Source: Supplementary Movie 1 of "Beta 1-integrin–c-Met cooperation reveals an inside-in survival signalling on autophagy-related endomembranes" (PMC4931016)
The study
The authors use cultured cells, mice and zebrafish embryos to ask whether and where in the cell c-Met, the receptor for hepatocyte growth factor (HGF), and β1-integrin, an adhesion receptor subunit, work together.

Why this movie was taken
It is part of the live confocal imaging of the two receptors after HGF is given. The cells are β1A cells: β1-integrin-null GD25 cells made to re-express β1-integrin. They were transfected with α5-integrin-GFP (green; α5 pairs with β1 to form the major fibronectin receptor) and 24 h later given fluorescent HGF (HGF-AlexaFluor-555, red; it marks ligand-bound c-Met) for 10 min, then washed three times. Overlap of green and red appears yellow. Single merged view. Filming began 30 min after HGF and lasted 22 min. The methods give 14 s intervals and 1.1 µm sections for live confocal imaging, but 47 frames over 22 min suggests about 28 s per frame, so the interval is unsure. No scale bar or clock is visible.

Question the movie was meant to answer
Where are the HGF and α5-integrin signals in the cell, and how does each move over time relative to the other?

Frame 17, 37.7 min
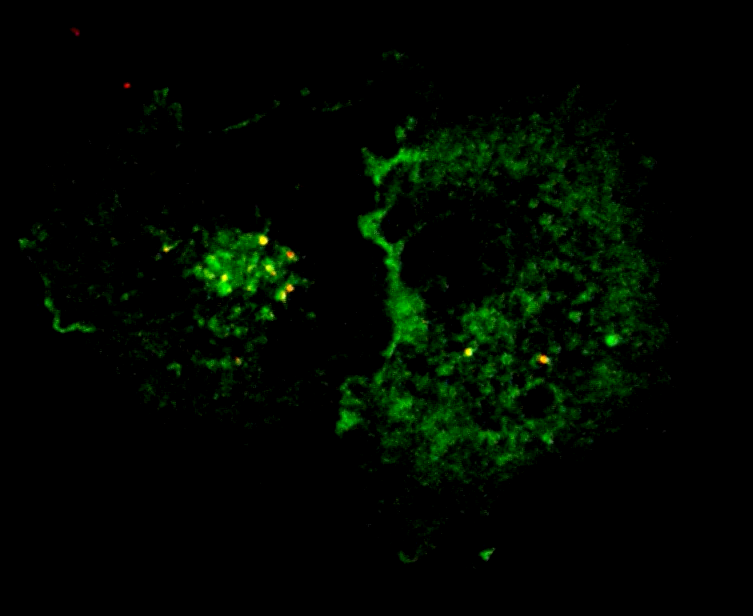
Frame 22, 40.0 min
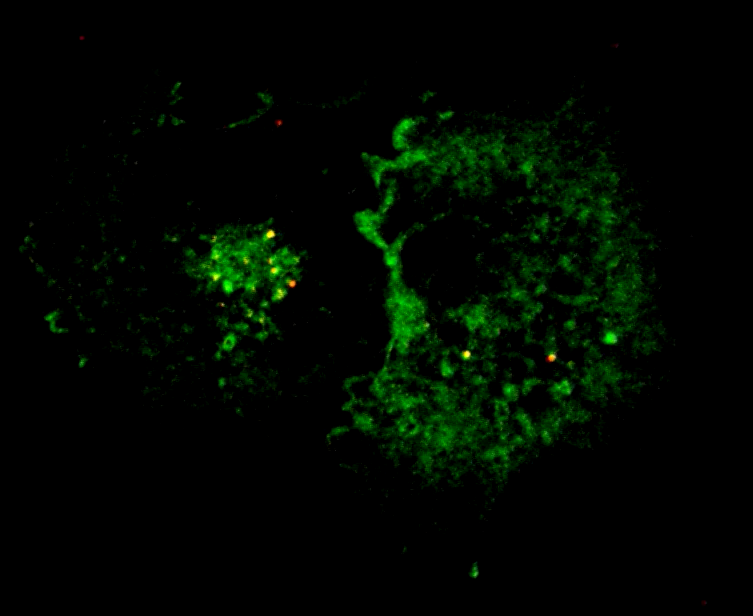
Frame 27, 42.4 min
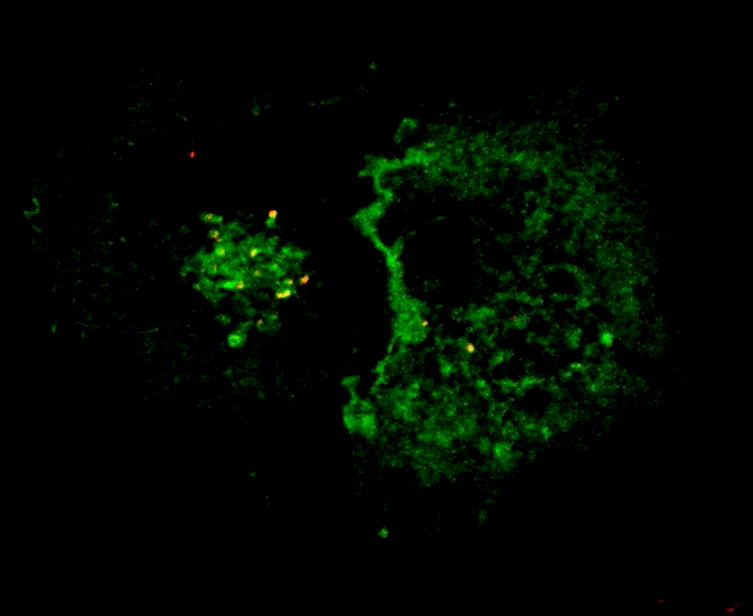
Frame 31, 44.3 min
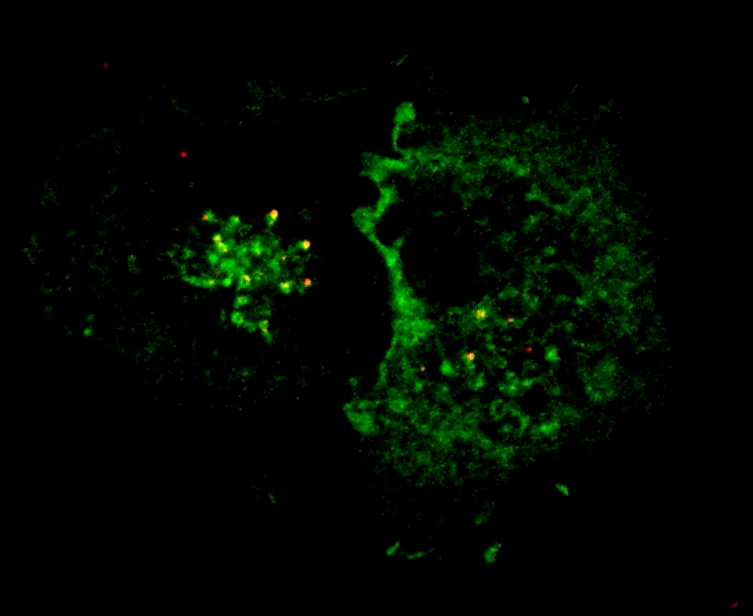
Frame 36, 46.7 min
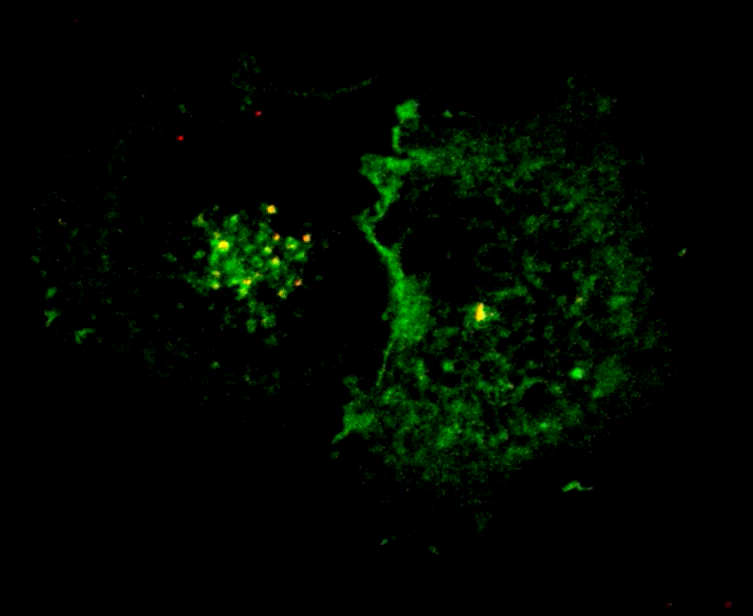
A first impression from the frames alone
The compact cluster opens into a rosette with HGF-rich heads on the tips of α5 spokes. Seen: the cluster is a dense mass early on. At about 41–45 min it has short α5 projections, with several of the clearest HGF spots at or just beyond their outer ends. The upper one keeps an α5 stalk on its inner side for several frames. Some HGF spots remain inside the cluster, so redistribution is partial. Established: endosomes sort cargo through tubules, and motors can pull tubules from a vesicle cluster. Inference: HGF-carrying vesicles may lead tubules out of the cluster along radial microtubules, or they may be tethered to it by α5-rich membrane. The notes mention one tail but not the overall tip arrangement.

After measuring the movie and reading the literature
One growth-factor vesicle leaves cluster trailing integrin tail
In one of two cells, spots of internalised growth factor (HGF) became more common at the edge of a central integrin cluster, and one bright spot there kept a short inward-pointing integrin tail for about five minutes, but a general crown of growth-factor tips on integrin spokes is not shown.

The first reader saw the central a5-integrin cluster of the smaller cell open into a rosette with HGF-rich heads on a5 spokes. The general claim fails its own test. At 40-70 px in frames 23-36, HGF spots score as tips more often than rotated a5-positive pixels (0.20 vs 0.07), but one vesicle carries this: without it the scores are 0.11 and 0.06, with an interval crossing zero, and a5-only puncta score 0.09. Tips are no commoner than in the earliest frames (0.26). A looser score leaves only a hint (0.22 of 63 vs 0.12 of 102). HGF spots were also less often at the mask edge than a5-only puncta.

Two parts hold, in one of two cells. The cluster loosens: mask area rises from about 4330 to 5140 px and the core dims. HGF spots become commoner far out: the share beyond 45 px rises from 0.22 to 0.47, while that of a5-only puncta ends lower, 0.36 to 0.26, after a mid-movie rise. Against the a5 mask, the mean HGF percentile climbs from 0.56 to 0.68. Yet the inner count hardly falls, so spots entering the single section may supply much of this.

The striking element is one vesicle. Linked from inside the cluster, with some uncertain steps, it moves to the upper rim, jumps out between frames 22 and 24, and then stays nearly fixed. In all ten frames from 25 to 34 it has a short a5-positive, mostly HGF-poor arm within 23 degrees of inward (seen). Channel offset is too small to make it. The arm does not reach the cluster in plane, where green falls to 3-35, and the vesicle stays put after the arm fades, so a tether is not needed. The neighbouring cell shows no rosette, and Movie 2 has no comparable cluster.

I read this as outward movement of one HGF/a5 endosome with an a5 tail or follower. That it is a tubule, moved along microtubules, or a sorting event is untested; a satellite vesicle or a focus change remains possible. The source paper reports only co-trafficking for this movie, and the figures opened show colocalisation without radial dynamics. Outward Met vesicle movement after HGF is known (PMC6519375), as are recycling-cargo tubules on ligand-filled endosomes (PMC3091875) and tubule-dependent a5b1 recycling (PMC8353527). What is left is a single example in this receptor pair: a modest lead.

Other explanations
(1) Separate vesicles in line, or a satellite a5 vesicle beside the HGF vesicle, about 23%. For: profiles often show a second green shoulder or peak 8-10 px in, with a gap beyond; a5-only puncta have arms too. Against: same side for 10 successive frames. (2) Focus or shape change: the cluster flattens or slides relative to a single 1.1 um section, so rim vesicles enter the plane, about 18%. For: outer count rises without loss of inner spots; cluster centre moves about 20 px right and 19 px up. Against: the upper vesicle is linked from inside the cluster, though not surely; the neighbour's junction shifts only ~3 px, so stage drift is not the cause. Not excluded without z-stacks. (3) Tether: the vesicle stops at a near-fixed site for 24 frames, but it stays after the arm fades, so the visible arm is not needed to hold it; about 5%. (4) Channel offset: median R-G offsets <=0.2 px and outer radial offsets 0.26-0.52 px in all windows, too small for an arm 7-12 px away; <2%. (5) Chance alignment accounts for the non-upper rim 'tips' as well as anything measured.

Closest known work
Nearest: PMC6519375 (opened passages): Met and Rab4 vesicles show net outward, CLIP-170 and GGA3-dependent movement after HGF along microtubules. Same: outward movement of Met endosomes after HGF. Differs: no a5 tail or cluster geometry in the passages read; other cell lines. PMC3091875 (opened passages): live imaging shows transferrin tubules radiating from an EGF-containing vacuolar portion, then fission. Same: ligand body with a recycling-cargo tubule. Differs: other cargoes; EGF endosomes move inward. PMC8353527 (opened passages): a5b1 recycling depends on tubule scission; Rab11 tubules >2 um lasting >100 s are rare in controls (6/325). Differs: no HGF in the passages read; our movie has no scale bar, so lengths cannot be compared. PMC6697747 (opened passages): HGF drives Met, NRP1 variants and active b1 to perinuclear compartments. Left as new: one example, in the HGF/a5 pair, of an a5 arm on an HGF vesicle outside the cluster. PMC10511057 and PMC2533098 were seen only as search results.

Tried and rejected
Edge-distance count on a smoothed mask: HGF was at the edge less often than a5-only in every window and did not rise from frames 11-22 to 23-36; this counts against the claim, though the mask grows with time. The first backward track of the upper spot failed at a fixed search radius and was redone with a larger one, which raises the risk of a wrong link. Tracks of two right-hand rim spots broke, so they are not counted as escaping vesicles. Channel misregistration and stage drift were tested and rejected as full causes. Movie 2 was examined by eye; no convincing tailed vesicle at its resolution. Not run: a bootstrap of the looser arm score over all windows, and a count of distinct tailed vesicles.

